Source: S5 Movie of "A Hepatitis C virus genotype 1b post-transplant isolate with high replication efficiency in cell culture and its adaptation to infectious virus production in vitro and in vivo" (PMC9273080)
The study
The authors clone an HCV isolate from a liver-transplant patient, passage it in human hepatoma cells (Huh7-derived), and study its replication, virus production and how it passes between cells, using other HCV strains for comparison.

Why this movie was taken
It belongs to the live imaging of the virus spread assay, here with JC1, a genotype 2a chimeric reference virus. HCV-positive donor Huh7-Lunet CD81 cells carrying MAVS-GFP-NLS (green) are co-seeded with initially naive recipient cells carrying MAVS-mCherry-NLS (red); the fixed-cell version of the assay uses a 1:5 ratio. Each reporter is tethered to mitochondria, so it looks cytoplasmic, until the HCV NS3-4A protease cuts it; the fluorescent part then moves to the nucleus. Nuclear green marks an infected donor and nuclear red an infected recipient. Single merged field, one image every 30 min for 72 h; clock printed at top left (h:min:s). Scale bar 20 µm.

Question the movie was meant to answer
How do an HCV-positive donor cell and the recipient cells around it behave over time, and does the reporter in recipients change location, when and where?

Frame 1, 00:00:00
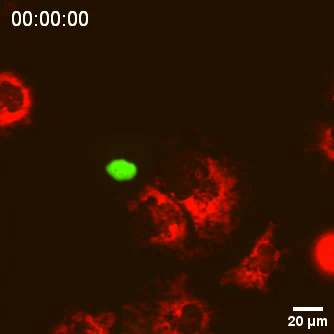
An HCV-infected hepatoma cell sits among naive cells that all carry a built-in sensor for the viral protease. HCV replicates its RNA on remodelled ER membranes and makes NS3-4A, which matures the viral polyprotein and also cuts MAVS, the mitochondrial adaptor of RIG-I signalling. In the sensor, that cut frees the NLS-tagged fluorescent protein for nuclear import, so relocation reports protease activity inside a cell, a step later than entry. The recipients must therefore take up virus, translate its genome and build up enough protease before they respond, and the movie asks which of them do so, when, and how near the donor.

At the start, the donor's protease has already done its work: MAVS-GFP fills one oval nucleus about 20 µm long, with almost none left in the cytoplasm. The spread recipients, including the two closest to the donor, keep MAVS-mCherry in a mitochondrial network around dark nuclei, so none of them shows detectable cleavage. One intensely bright, round recipient, cut off by the field edge, cannot be scored; it is probably rounded for division, loosely attached or dying. The donor's outline is invisible because its reporter has left the cytoplasm, so whether it already touches those neighbours is unknown.

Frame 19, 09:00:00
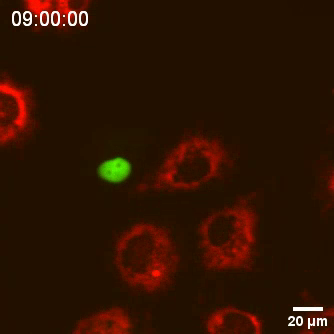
The recipients are growing and dividing normally but show no sign yet of productive infection. The one lying beside the donor rounds up at about 04:30, its mitochondria packed into a compact, bright body, and by 06:00 two daughters are spreading in its place. By 09:00 one daughter sits next to the donor nucleus, its process reaching within about 10 µm of it, while its sister has moved away.

Both daughters have MAVS-mCherry back in a mitochondrial network around dark nuclei, as do the other scorable recipients. The reporter therefore stayed tethered through mitosis, although the nuclear envelope opens then. Nine hours is probably too short for entry, translation and enough NS3-4A to build up, so virus could already be inside undetected.

The donor stays undivided, its GFP still nuclear except in dark spots that are probably nucleoli. The rounded recipient at the edge was in mitosis: it is two round bodies by 00:30, and by about 02:00 both have spread, with mitochondrial reporter around dark nuclei.

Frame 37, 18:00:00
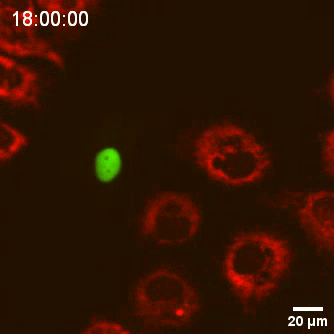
Recipients keep proliferating, and still none shows protease cleavage. The cell below the donor divides between 10:30 and 12:00. Its daughters separate, one keeping the bright MAVS-mCherry spot, probably a clump of mitochondria or reporter aggregate that passed whole to one side. The other daughter is now the recipient nearest the donor nucleus, because the earlier neighbour pulled in its process and moved away. Proximity to the donor therefore changes over hours, although actual contact still can't be judged. At the field edge, another recipient rounds up by 12:00, and two spread cells, probably its daughters, lie there by 15:00.

Mitochondria still ring dark nuclei; the faint nuclear haze in the dimmer daughters was already present in their mother and stays below the cytoplasmic signal, so it is not evidence of cleavage. Rounded gaps beside two nuclei could be vacuoles or nuclear lobes.

The donor's nucleus turns but does not divide, and GFP stays inside. HCV can slow the hepatoma cell cycle, but one cell cannot show that here.

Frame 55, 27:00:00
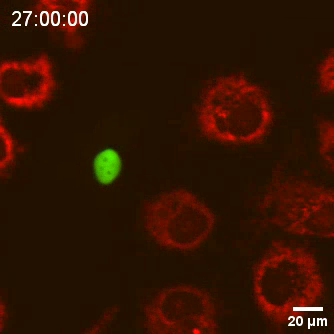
The first sign of protease activity is probably emerging: MAVS-mCherry slowly builds up in the nuclei of two recipients, though neither has yet lost its mitochondrial network. In the daughter below the donor, nuclear reporter rises from about 0.2 to 0.6 of the cytoplasmic level between 18:00 and 27:00. In the daughter that sat beside the donor at 09:00 and has since moved off, it rises from about 0.15 to 0.4. Their sisters change much less over the same hours, so focus, bleaching or out-of-focus light, which would affect all cells, explains this poorly. Both perinuclear rims are still brighter than the nuclei, so cleavage is partial and infection still provisional.

The recipients are otherwise between divisions. None of those that stay in view divides, as expected for cells born at about 06:00 and 12:00, since hepatoma cell cycles usually last about a day or longer. Another recipient crawls in from the edge, elongates by 24:00, then pulls back, its mitochondria spread thinly toward the space it left.

The donor's nucleus hardly moves and keeps its GFP, so sustained protease activity is likely, though it does not prove virus release. It has grown by about 40% in area since the start, so the cell is probably advancing through its cycle.

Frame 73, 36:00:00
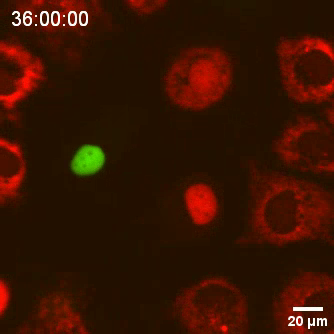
Infection now shows itself in recipients: NS3-4A has built up enough to strip MAVS-mCherry from mitochondria. In the recipient below the donor, nucleus and cytoplasm match by 30:00, the nucleus leads by 33:00, and by 36:00 almost all reporter is nuclear. A second, across the open space, follows about three hours later, with much reporter still diffuse in its cytoplasm. It is the daughter that sat beside the donor at 09:00; it has since moved to about 95 µm away, so its present distance doesn't show where it was infected. A third recipient, cut off by the edge over 100 µm from the donor, already looks filled by 29:30, so another virus source is possible. Nuclear import usually takes minutes, so the hours-long shift probably tracks rising protease. Neither fully visible responder divides, so mitosis doesn't explain it.

Each followed responder has an uncleaved sister: the spot-bearing cell for the first, and the daughter that had left the donor by 09:00 for the second. Infection after the sisters separated, or unequal inheritance of virus, would explain both pairs. A recipient at the opposite edge, now closer to the donor than either responder, is also uncleaved, so present proximity alone doesn't predict response; the route of transfer stays unresolved.

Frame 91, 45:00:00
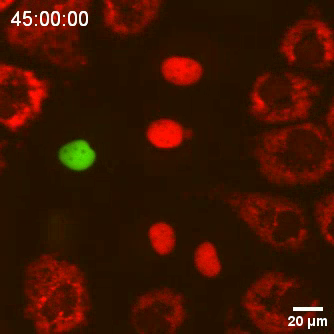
Infected recipients can still divide, so one infection becomes two infected cells without a new transfer. The second responder's nucleus is filled at 37:30; its MAVS-mCherry spreads through the cell at 38:00 and dims across two forming daughters by 39:00, because the nuclear envelope had opened and freed the cleaved reporter. By 39:30 both daughters have reimported it. The first responder also divides between 39:00 and 40:30, about 28 hours after its birth, so infection has not stopped its cycle. These four filled nuclei therefore represent two infections.

Two uncleaved recipients divide too, at about 38:00 and 39:00, but their reporter stays in bright, compact masses and returns as mitochondrial networks. Mitosis alone thus does not free the reporter. The first responder's spot-bearing sister slips partly out of view and probably divides at about 39:30; the smaller cell left at the edge, probably its daughter, has a dark nucleus, and the spot is lost from view. No other scorable recipient converts, and the third, cut-off responder has left view for now.

One infected daughter carries a small nuclear bud or micronucleus, possibly from imperfect chromosome segregation. The donor remains undivided, its GFP still nuclear.

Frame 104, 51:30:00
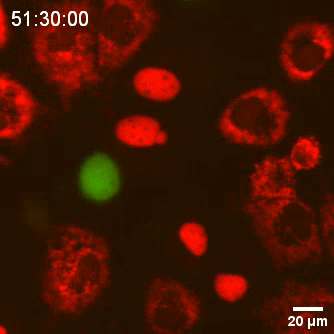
The infected donor has probably entered mitosis, after 49 hours undivided, during which its nucleus grew from about 230 to 380 µm². Its GFP is still nuclear at 49:00. By 49:30 it is dim throughout a spread cell roughly 75 µm long, and by 50:30 the cell has contracted into a smooth, nucleolus-free body. Total GFP hardly changes from before to after, so the reporter was redistributed inside the cell rather than leaked, as expected when the nuclear envelope opens. That dimmer, larger body is therefore probably the whole rounded cell, not a nucleus; nuclear rupture before death remains possible until daughters appear. The dark spot at 49:30 lies near the earlier nuclear notch, perhaps a vacuole or lipid droplet that indented it.

The four infected daughters keep MAVS-mCherry nuclear, so cleavage persists. The bud on one fills progressively, suggesting it imports the reporter or connects to the main nucleus.

No scorable recipient newly converts. One large uncleaved cell retracts abruptly after 50:30, leaving a grainy mass beside a compact, bright body; division and death can't yet be separated. A bright body at the field edge could be another infected nucleus, but it is cut off.

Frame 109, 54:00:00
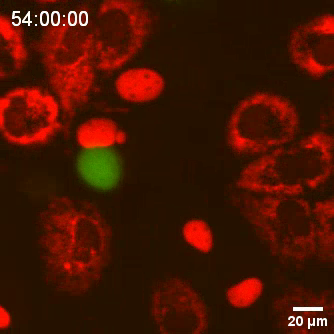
The donor has stalled: about four and a half hours after its GFP left the nucleus, it is still one smooth, rounded body with no daughters. Huh7-type cells usually finish mitosis in an hour or two, so simple division, which I favoured, is now less likely than mitotic arrest or early death; it has not visibly fragmented.

The infected daughter with the bud moves against the donor by 53:00, and its nucleus flattens along their interface, showing close apposition. MAVS-GFP and MAVS-mCherry do not visibly mix, which argues against fusion. Because this recipient was already infected, the contact says nothing about how virus first reached it.

A second GFP source brushes the far edge of the field, brightest at 53:00 and nearly gone by 54:00. It is probably another donor just outside, so the followed donor need not be the only source of virus.

The retracted recipient survives: its grainy and compact parts loosen from 52:00 and spread into a mitochondrial network around an elongated dark region, possibly two nuclei. Division, perhaps with incomplete cytokinesis, fits better than death.

No fully visible recipient newly converts, including the uncleaved cell drawing near the infected daughter.

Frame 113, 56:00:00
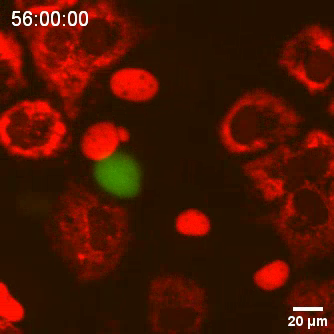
The donor is still arrested, with no daughters six and a half hours after GFP left its nucleus. It stays one smooth body with no visible fragmentation or re-formed nucleus, though it becomes slightly egg-shaped. Because soluble GFP is retained, its plasma membrane is probably intact, so prolonged mitotic arrest or slow early death fits better than lysis.

The donor slides along the infected daughter with the bud, whose nucleus rounds up as the flattened contact face tilts and shortens. The two reporters remain separate, again giving no sign of fusion.

The first responder's infected daughters move apart, from roughly 50 to 63 µm, with MAVS-mCherry still nuclear, while the second responder's pair, one of them pressed against the donor, stays about 45 µm apart. Infection has not immobilised them, so migration can carry it to new neighbours.

No fully visible recipient converts. The dim recipient below the donor now approaches it, and the bright-ringed one nears the infected daughter, yet both keep mitochondrial networks around dark nuclei. The evenly filled body entering at the field edge may be another infected nucleus, but remains cut off.

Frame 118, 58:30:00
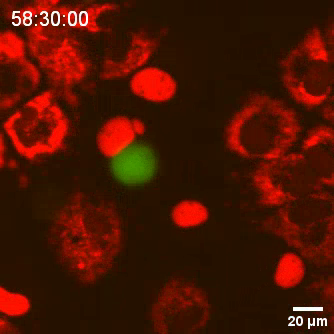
A second infected donor lies just outside the field: an intensely GFP-bright body, probably its nucleus, shows at the edge at 56:30 and is gone by 57:30. It lies about 40 µm along the edge from the earlier glimpse at 53:00, so it may be the same mobile cell or another. The arrested donor therefore can't be assumed to be the source of every recipient infection here.

The followed donor has now spent about nine hours without a nucleus. It rounds up into a smooth sphere and keeps its GFP, so arrest or slow early death without lysis still fits. It travels about 10 µm with the budded infected daughter, whose nucleus is flattened against it again by 58:30. Adhesion probably tows the rounded cell, and the reporters still don't mix.

The recipients above are remodelling: one contracts to a compact ring at 57:00, respreads by 57:30, then a gap opens between it and its neighbour. MAVS-mCherry stays mitochondrial in both.

All four infected daughters keep nuclear reporter. The large recipient below the donor came in from the lower edge at about 31:00 and has a bright spot of its own; it is not the first responder's spot-bearing sister. Its nucleus contrasts less with its cytoplasm, which could be focus or early cleavage. The smooth body at the edge increasingly looks like an infected nucleus.

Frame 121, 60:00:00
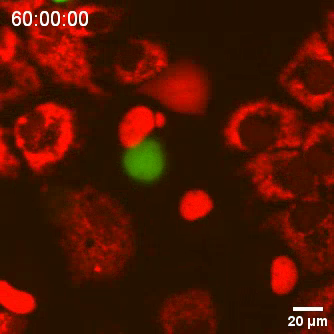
One infected daughter, the one beside the budded cell, is probably entering mitosis about 20 hours after its birth. Its MAVS-mCherry is still confined to the nucleus at 59:30. By 60:00 the reporter fills a dimmer, tapered, cell-sized area, as expected when the nuclear envelope opens. The cell hasn't fully rounded up, and nuclear rupture is possible until daughters reimport the reporter. The freed reporter also outlines the cell body, whose edge meets the uncleaved recipient above. Infected and uncleaved cells can therefore lie closer together than their nuclei suggest.

The followed donor has now gone about ten and a half hours without a nucleus and still retains GFP. It moves with the budded daughter, without visible reporter mixing. The second donor's signal returns at the field edge by 59:30.

The spot-bearing recipient's nucleus stands out even less from its grainy cytoplasm. That resembles the first responder's early haze, but focus could also explain it, so early cleavage remains tentative. No recipient clearly converts.

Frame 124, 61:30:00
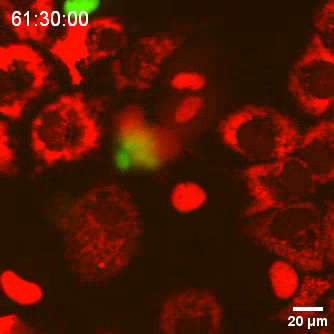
The infected daughter beside the budded cell completes division. It rounds up at 60:30, splits into two dim halves by 61:00, and by 61:30 MAVS-mCherry is concentrated in two nuclei, confirming mitosis rather than nuclear rupture. Infection has now passed through a second division. The budded daughter probably follows: its filled nucleus disappears between 60:30 and 61:00 as dim reporter spreads through a cell-sized area, though it has no daughters yet.

The donor finally breaks up, its GFP becoming irregular with a separate rounded fragment by 61:30. Apoptosis after mitotic arrest is more likely than a late division. The reporters now overlap, but vertical stacking with the rounding daughter explains that without fusion.

The spot-bearing recipient's nucleus is again darker than its mitochondrial network, so the suspected early cleavage was probably focus. An uncleaved recipient below the second donor contracts into a bright, tapered body, too saturated to score. The edge body, now fully visible, looks like an infected nucleus.

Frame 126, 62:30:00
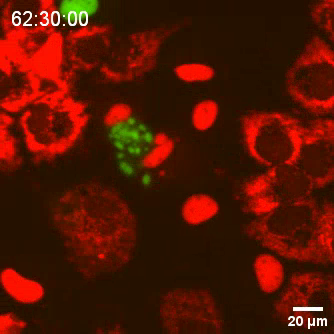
The donor completes its death while the budded infected daughter completes division, so infection outlives the cell followed from the start. MAVS-GFP resolves into clumps at 62:00 and many separate rounded bodies by 62:30. This strongly supports apoptosis, because the GFP stays in discrete, probably membrane-bound fragments instead of leaking away as in lysis. HCV can trigger caspase-3-mediated apoptosis in Huh-7.5 cultures (PMC5156923), but why this donor stalled and died can't be told from one cell.

The budded daughter's MAVS-mCherry is still dim through the cell at 62:00, with one nucleus beginning to refill. By 62:30 two bright nuclei flank the donor debris, about two hours after the envelope opened. One carries a lobe with a small reporter-positive body nearby, suggesting faulty chromosome segregation again. The reporters separate clearly, supporting stacking over fusion; the fragments could lie between the daughters or be engulfed.

The two followed infections have thus yielded six infected cells, and the kidney-shaped nucleus that came in from the edge is a seventh. No scorable recipient clearly converts; the bright, tapered one remains too saturated.

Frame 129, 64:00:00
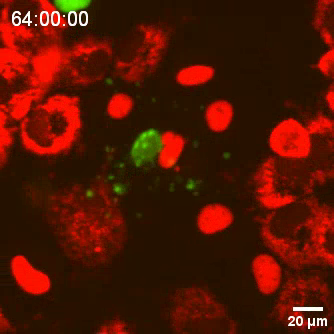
The donor's corpse now breaks apart and scatters, so its remains reach cells it was not lying against. The clump of GFP-positive bodies pulls together by 63:30, then within half an hour leaves a smaller oval remnant against the lobed infected nucleus and many small fragments up to about 50 µm away. Some overlap the spot-bearing recipient, but whether they are engulfed or merely resting on it can't be told. They could carry virus, but any infection this late would probably not cleave MAVS before the movie ends.

The uncleaved recipient to the right of the infected group contracts by 63:30 and rounds up by 64:00. It resembles a filled nucleus but is larger, and has just lost its mitochondrial ring by compaction; the patchy dark centre is probably the chromosome or spindle region. This fits mitosis, not cleavage, pending daughters. A neighbour at the edge also contracts.

The six infected cells keep MAVS-mCherry nuclear, and no scorable recipient clearly converts.

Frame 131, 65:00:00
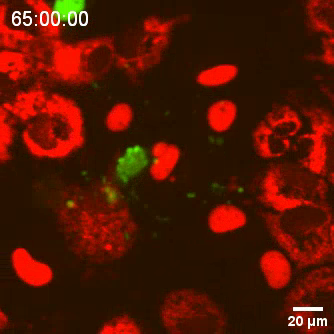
The rounded recipient to the right of the infected group was indeed dividing, and it remains uncleaved. By 64:30 its mitochondria have split into three compact masses, and by 65:00 two of them ring small dark nuclei while the third borders another dark area. Three poles suggest a tripolar mitosis, which is fairly common in aneuploid hepatoma lines, but a micronucleated daughter or a neighbour's mitochondria could look similar. MAVS-mCherry stays tethered throughout, unlike the cell-wide haze of dividing infected cells.

The donor's corpse draws away from the lobed infected nucleus toward the spot-bearing recipient and grows knobbly with blebs, leaving a small GFP body at the notch. Two fragments stay over the recipient's margin, but one shifts against the cell's own movement, so uptake remains unproven. Other debris drifts or fades.

The second donor moves further into view, its GFP-filled nucleus showing probable nucleoli, so it is probably in interphase. All six infected cells keep nuclear reporter, and no scorable recipient converts.

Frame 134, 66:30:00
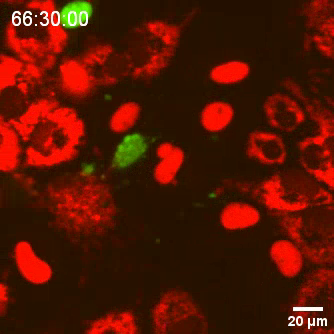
The recipient to the right of the infected group has left mitosis with MAVS-mCherry still on its mitochondria, which rules out cleavage for its two clear daughters. Their mitochondrial rings round out and their centres draw apart from about 13 to 25 µm, each around one dark nucleus. The third dark area also keeps a mitochondrial border but merges with brighter neighbouring cytoplasm, so a third daughter remains possible and tripolar mitosis unproven.

The donor's corpse stays compact and becomes less knobbly. Its debris leaves the notch of the lobed infected nucleus, while the main clump near the spot-bearing recipient now lies just beyond that cell's margin; attachment or passing contact thus fits it better than uptake. The lobe's neck narrows, suggesting nuclear budding, and the notch persists without debris pressing there.

The second donor's whole nucleus is now visible, GFP-filled. A recipient beside it keeps mitochondrial reporter around a dark nucleus. The saturated body below sharpens into a nucleus-sized oval, which could mean either rounding or a newly filled nucleus. Previously converted recipients stay converted.

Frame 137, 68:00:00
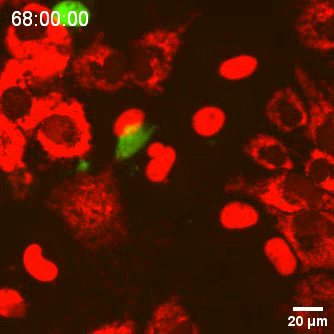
The corpse of the first donor comes up against another infected cell: its GFP clump touches the unlobed sister's nucleus by 67:30 and overlaps it by 68:00. The reporters mix only in that strip, so stacking fits better than fusion. Engulfment is possible but unproven. The clump has also lost its knobbles and become tapered, probably as it is pulled or deformed by its neighbours.

The saturated recipient below the second donor widens and joins the neighbouring cytoplasm, leaving no discrete oval. Respreading after contraction thus now fits better than a newly filled nucleus, though saturation hides its interior.

The bright-ringed recipient loses the mitochondrial strand across its nuclear area. The faint haze beneath was already there, so cleavage isn't shown. The possible third daughter now has a clearer ring, slightly favouring tripolar mitosis, but it lies at the edge.

An infected nucleus elongates along an uncleaved neighbour whose nucleus stays dark. A bright body entering at the edge can't yet be scored, and no scorable recipient converts.

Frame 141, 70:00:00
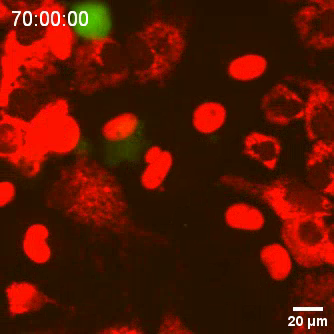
The second donor probably enters mitosis, as the first did before stalling and dying. Its nucleus is compact and GFP-filled until 69:00. By 69:30 GFP is dimmer across a larger area, and by 70:00 it fills a smooth, round body about 25 µm wide, consistent with nuclear envelope opening and rounding. Only daughters would show that this division succeeds.

The bright-ringed recipient shrinks and rounds up after 69:00; its dark centre narrows, then disappears under saturated MAVS-mCherry. Compaction of mitochondria before division explains this better than cleavage, but its interior can't be scored.

The first donor's corpse overlaps more of the infected sister's nucleus, then fades into a diffuse patch by 70:00. Late membrane rupture could release its GFP, but a move out of focus is equally possible, so the mixed signal still doesn't show fusion or uptake.

A smooth body entering at the edge may be another infected nucleus. The visible converted recipients keep nuclear reporter, and no scorable recipient newly converts.

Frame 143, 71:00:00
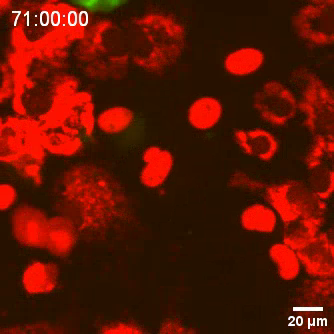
Another infected cell divides, so infection again spreads by inheritance. Its kidney-shaped, MAVS-mCherry-filled nucleus gives way by 70:30 to a round body about 28 µm wide, the whole rounded cell after nuclear envelope opening. By 71:00 it has split in two, each half dim with a bright centre, probably a daughter nucleus beginning to reimport cleaved reporter.

An uncleaved recipient beside the right-hand infected nuclei probably divides too. It rounds up around a narrow dark band by 70:30, perhaps the chromosomes, then leaves two mitochondria-rich masses. Its reporter stays tethered, the contrast expected without NS3-4A.

The bright-ringed recipient opens into a network with several dark areas, arguing against a reporter-filled nucleus; respreading or division could explain it.

The second donor widens and becomes patchy, suggesting division, but the edge hides any daughters. As the corpse's GFP fades, the neighbouring infected nucleus loses its mixed signal, which favours overlap over fusion. The compact cell below the new daughters remains unscorable, and no recipient clearly converts.

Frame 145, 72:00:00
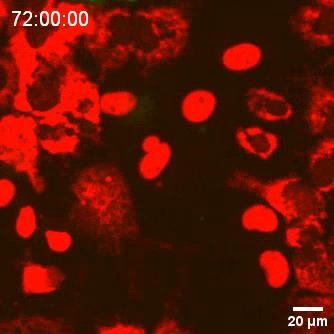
The infected cell on the left completes division. By 71:30 its daughters have emptied their cytoplasm and packed MAVS-mCherry into two compact nuclei, and by 72:00 they have drawn about 25 µm apart. Reimport into reassembled nuclei within 30 minutes contrasts with the hours-long first conversions, supporting protease build-up, not import, as the slow step.

The recipient beside the right-hand infected nuclei has divided uncleaved: its mitochondria now lie around separate dark nuclei. The bright-ringed recipient also ends as separate mitochondrial bodies around dark areas, which now favours an uncleaved division. The spot-bearing recipient ends without a filled nucleus; its reporter is still grainy and mitochondrial, though mitochondria hide the nucleus. The second donor's GFP shows two patches at the edge, compatible with daughters, before mostly leaving view. The compact cell below the new daughters remains unscorable.

Eight fully visible nuclei now hold MAVS-mCherry, but only two conversions were followed clearly, from the first nuclear haze by about 27 hours to filled nuclei by about 37; division supplied much of the rest. Neighbouring recipients stay unconverted, though infections too recent for detectable cleavage would be missed. Direct cell-to-cell transfer and released virus remain indistinguishable.

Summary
HCV-infected hepatoma cells make NS3-4A, which cuts MAVS from mitochondria; the freed NLS-tagged reporter enters the nucleus. The donor was already infected at 00:00, its GFP nuclear. Recipients moved and divided with MAVS-mCherry on mitochondria until a faint nuclear rise, clear by about 27:00, began in two of them. Both then shifted their reporter to the nucleus over hours and were filled by about 37:30, probably as protease accumulated after a hidden period of entry, translation and replication.

Both then divided. Their cleaved reporter spread through each mitotic cell and returned to the daughter nuclei, giving four infected cells by 40:30 and, after two more divisions, six by 62:30. Uncleaved recipients divided with the reporter still on mitochondria, so mitosis alone did not release it. The donor's nucleus grew for 49 hours; its GFP left the nucleus by 49:30, and the cell stayed rounded for about 12 hours, then fragmented at 61:30–62:30, probably by apoptosis. An infected cell that had entered from the edge divided at 70:30–71:30, bringing the fully visible converted nuclei to eight.

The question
Partly answered. Recipient reporter does relocate. Nuclear and cytoplasmic signal match at 30:00 in the first responder and about 33:00 in the second; the nucleus dominates by 36:00 and 37:30. Both responders descend from the two recipients nearest the donor at the start. The second sat beside the donor at 09:00, then moved to about 95 µm away before its nucleus filled, so distance at conversion does not show where infection happened. Early contact or closeness is therefore compatible with transfer, but each responder's sister stayed uncleaved while it could be scored. The donor stayed undivided through 49:00, then rounded and died by 62:30 (60:00 and 65:00 show before and after).

Who infected whom is not shown. A recipient at the edge, over 100 µm from the donor, already looked filled by 29:30; other GFP appears at the edge at about 53:00 and from 56:30; cell outlines are mostly invisible, and cells enter from outside. Direct transfer and released virus cannot be separated, and one field gives no rate.

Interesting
1. Division multiplies infected cells. I am confident of this for five infected divisions followed through to reimport, at 38:00–40:30, 60:00–62:30 and 70:30–71:30. Inheritance could inflate counts of spread. Lineage tracking with and without division blockers would separate inheritance from new infection. Anti-CD81 would test entry of released virus, but reports disagree on whether cell-to-cell transfer needs CD81 (PMC2885024, PMC3660333).

2. The donor rounded for about 12 hours, then died. Mitotic arrest followed by apoptosis is likely but not proven. HCV can slow proliferation and trigger apoptosis in Huh-7.5 cells (PMC5156923), but its role here is a guess from one cell; infected recipients divided in one to two hours. Histone and caspase reporters in many infected and uninfected cells, with and without a viral polymerase inhibitor, would test it.

3. Sisters differed in two lineages. Of the pair born by about 06:00 and the pair born by about 12:00, one daughter each converted while the other stayed uncleaved for as long as it could be followed, until about 36:00 and 39:00. I am sure of the difference over that time, not the cause: chance exposure after separation, unequal inheritance or lower permissiveness could explain it. Viral RNA staining and CD81 measurement in tracked sisters would help.

